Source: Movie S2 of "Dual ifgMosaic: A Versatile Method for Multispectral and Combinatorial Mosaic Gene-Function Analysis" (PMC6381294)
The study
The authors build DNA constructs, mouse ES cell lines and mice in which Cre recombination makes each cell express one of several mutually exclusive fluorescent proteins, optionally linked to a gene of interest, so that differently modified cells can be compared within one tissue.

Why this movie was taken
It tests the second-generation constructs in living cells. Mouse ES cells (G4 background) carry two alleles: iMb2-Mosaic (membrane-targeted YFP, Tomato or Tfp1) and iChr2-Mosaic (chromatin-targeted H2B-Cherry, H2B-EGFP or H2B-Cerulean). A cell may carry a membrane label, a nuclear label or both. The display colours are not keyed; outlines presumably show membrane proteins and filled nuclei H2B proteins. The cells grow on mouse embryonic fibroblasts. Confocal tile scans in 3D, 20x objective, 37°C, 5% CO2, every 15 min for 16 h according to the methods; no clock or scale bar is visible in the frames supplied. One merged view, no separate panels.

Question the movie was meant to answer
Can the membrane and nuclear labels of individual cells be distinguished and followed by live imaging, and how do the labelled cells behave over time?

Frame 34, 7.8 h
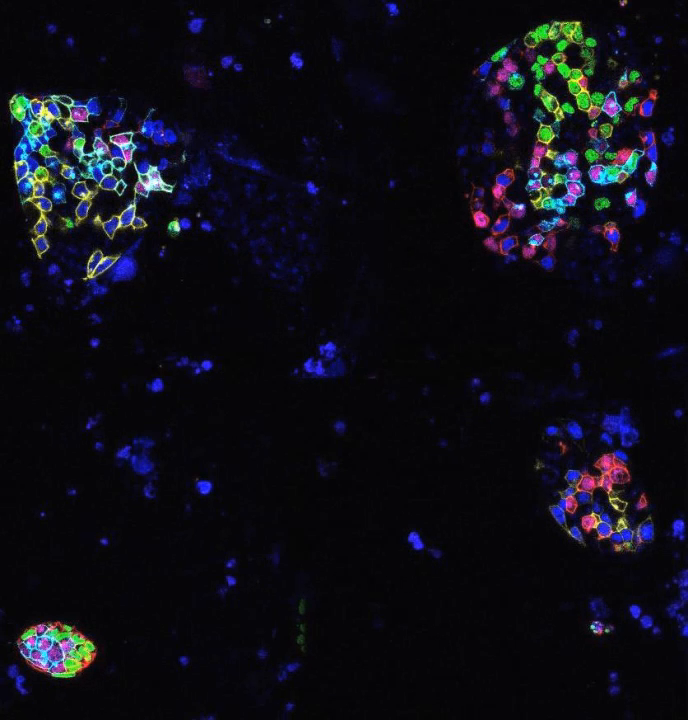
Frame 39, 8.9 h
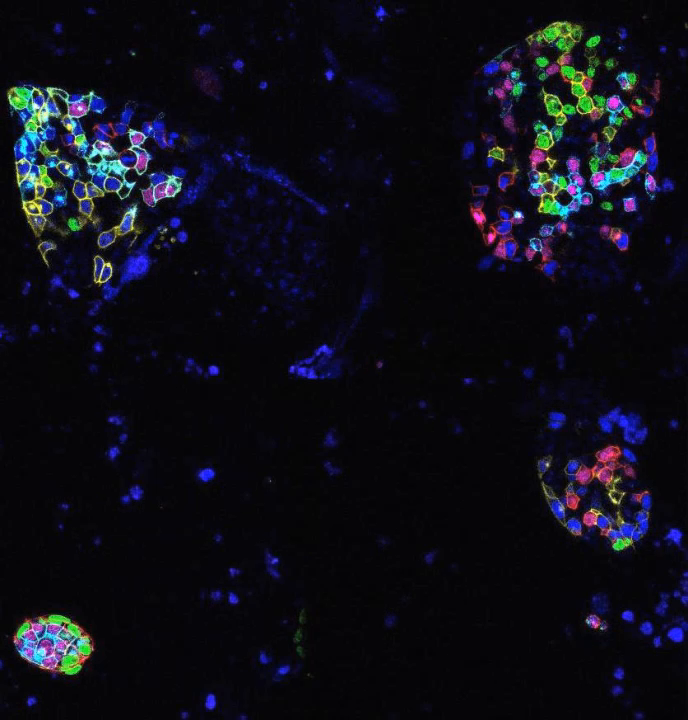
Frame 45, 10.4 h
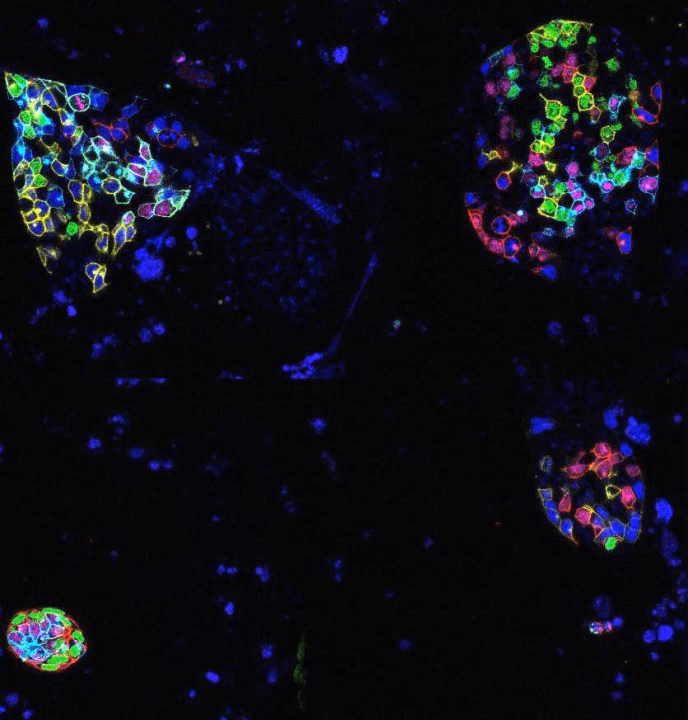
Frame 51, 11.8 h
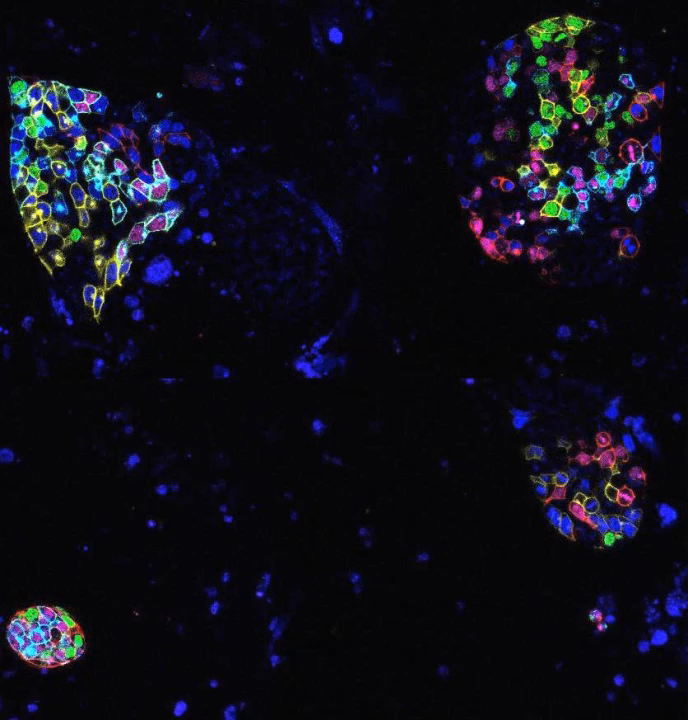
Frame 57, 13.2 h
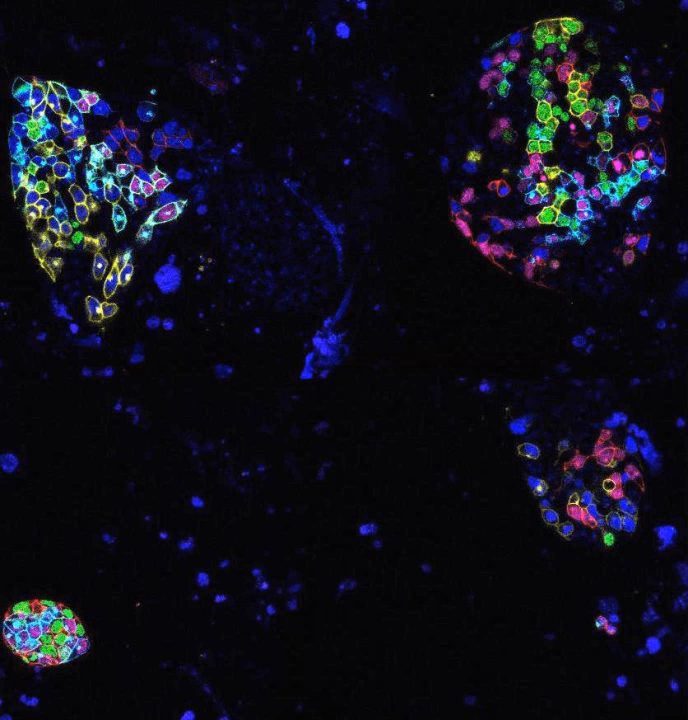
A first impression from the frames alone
Cells of two label combinations line up in a file where a feeder-like process had lain. Seen: a long feeder-like process runs obliquely beside this margin around 9.4-9.9 h and is lost by 10.4 h. From about 10.8 to 12.2 h, colony cells with two different label combinations lie end to end, elongated along much the same direction, reaching the detached pair, and the file then loosens. Inference: the process or matrix it left behind may guide ES cells, which would also explain how the detached pair regained contact. A tensed supracellular margin could give the same alignment. The notes treat the feeder change and the cell movements separately.

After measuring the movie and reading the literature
Stem-cell file forms beside, not along, feeder track
Stem cells at one colony edge briefly line up as a neighbouring feeder-like cell pulls in its long arms, but most of the file lies about a cell width inside where the process had been and the cells already leaned roughly that way, so this single event does not show them following a left-behind track.

The tests that would settle guidance cannot be run here: there is no z-stack, no matrix, feeder or actin label, and only one event. What can be tested is position, timing and movement.

Mouse ES cells at the lower-right rim of the first colony sit beside a large spindle-shaped cell visible only in blue, probably a feeder fibroblast but without an identifying marker. Its upper arm is present from about frame 33, and at frames 45-48 it withdraws its processes and rounds up. Over frames 46-52, yellow-outlined cells and teal-outlined cells with magenta nuclei form an end-to-end file that nears the detached yellow pair and then opens a gap. So far the first reader is right.

The key claim, that the file lies where the process had been, fails for most of its length. Labelled cells cover 1-5% of the process footprint at frames 48-50, but 62-68% of the same outline moved 20 px toward the colony. The upper arm stays empty through frame 50, and 0 of 5 tracked nuclei has its centre within 9 px of the axis at frames 46-50. Only the short lower tail is clearly entered, 34% by frame 52. Drift of at most about 5 px cannot explain the offset. Nor did alignment appear afterwards: order was 0.64 before and during the process, 0.45 while the file existed and 0.11 later.

Movement is mixed and partly against my first reading. Two of five tracked cells, opposite the arm, were already advancing and slowed at withdrawal. The other three, opposite the soma and tail, were nearly still and sped up to about 2 px per frame, more than two interior cells did. Net movement was also more along the process axis than across it. A living cell that blocks the lower rim until it withdraws is therefore a serious rival (30%) to ordinary rim rearrangement (50%); a left-behind track is about 7%. All of these causes are inferred. Earlier, at frames 30-34, the pair pressed against this cell with nuclei close to its later axis, but that is two or three nuclei.

The source paper uses this movie to show bright live labels; the passages, figures and supplement opened do not analyse feeders. Tracks made by fibroblasts and followed by carcinoma cells are known, as are sharp borders between fibroblasts and epithelial cells. What defines the first, cells lying in the track, is largely absent here.

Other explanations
Living feeder-like cell as a wall or contact cue, its withdrawal freeing the lower rim: about 30% (raised). For: 3 of 5 tracked cells sped up at withdrawal and the front opposite the soma moved only then; at frames 30-34 the detached pair touches this cell with 2-3 detected nuclei within 8-12 deg of the later process axis (S2 0.88-0.96), and order falls to 0.43 by frame 37. Against: 2 of 5 cells slowed; the front opposite the upper arm (T 45-60) was already falling, 15 to 7 px over frames 41-44; the speed-up could have pushed the feeder away or share a cause; one event.
Left-behind process or matrix guides the file: about 7%. For: band-nuclei mean axis 65 deg vs process 52 deg; from positions in a check, net movement at frames 44-51 is more along the axis than across it in 4 of 4 cells worked out (about 39 vs 16, 25 vs 7, 15 vs 6, 21 vs 12 px); the tail is entered. Against: upper arm almost empty while the file exists; order precedes withdrawal and then falls; the downward movement began earlier; matrix not labelled. Wider unseen matrix or another plane cannot be excluded.
Tensed supracellular margin: about 8%. For: slender end-to-end cells. Against: gaps, yellow cells two abreast, no actin or myosin marker, no recoil test.
Focus or display artefact: about 5%. Membranes are sharp over several frames, but a merged plane or projection cannot prove contact.

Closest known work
Nearest for the proposed mechanism: PMC4782997 (opened in part), carcinoma cells follow tracks made by carcinoma-associated fibroblasts in matrix. Same: fibroblast beside following cells. Differs: there the cells are in the track; here most are not.
Nearest for the living-boundary rival: PMC6589087 (opened in part), HaCaT and NIH3T3 cells stop at a sharp border on meeting, fibrosarcoma cells are repelled. Differs: other cells, repeated collisions.
PMC4585749 (opened in part): human ES colony edges have enriched actomyosin and inward traction; no feeder process or file in the passages read.
Search entries only: PMC8375131, fibroblast-led invasion from spheroids; PMC5428844, motility of human ES cells and pairs.
No paper on mouse ES cells guided by a withdrawn feeder process came up in 8 searches. Left as new: at most one unreplicated case of a lower ES rim speeding up as a feeder-like neighbour withdraws.

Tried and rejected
My earlier statement that rim speed changed little at withdrawal: withdrawn, because pooling the front hid opposite changes in the upper and lower cells. Debris drift correction jumped up to 88 px after frame 45, not used. Rim-tangent test could not separate rim from process inside the band. Frame 53 automatic axes include misread or interior nuclei (S2 -0.24), so windows were used. Single-bin fronts are noisy: bin T 30-45 jumps to -1 to -9 at frames 33, 36 and 37, and the pooled arm front reached 22 px at frames 33-35 before receding. Two interior control tracks (in3, in4) were unstable or moving strongly throughout and not used. Movie S1 is not a proper control.

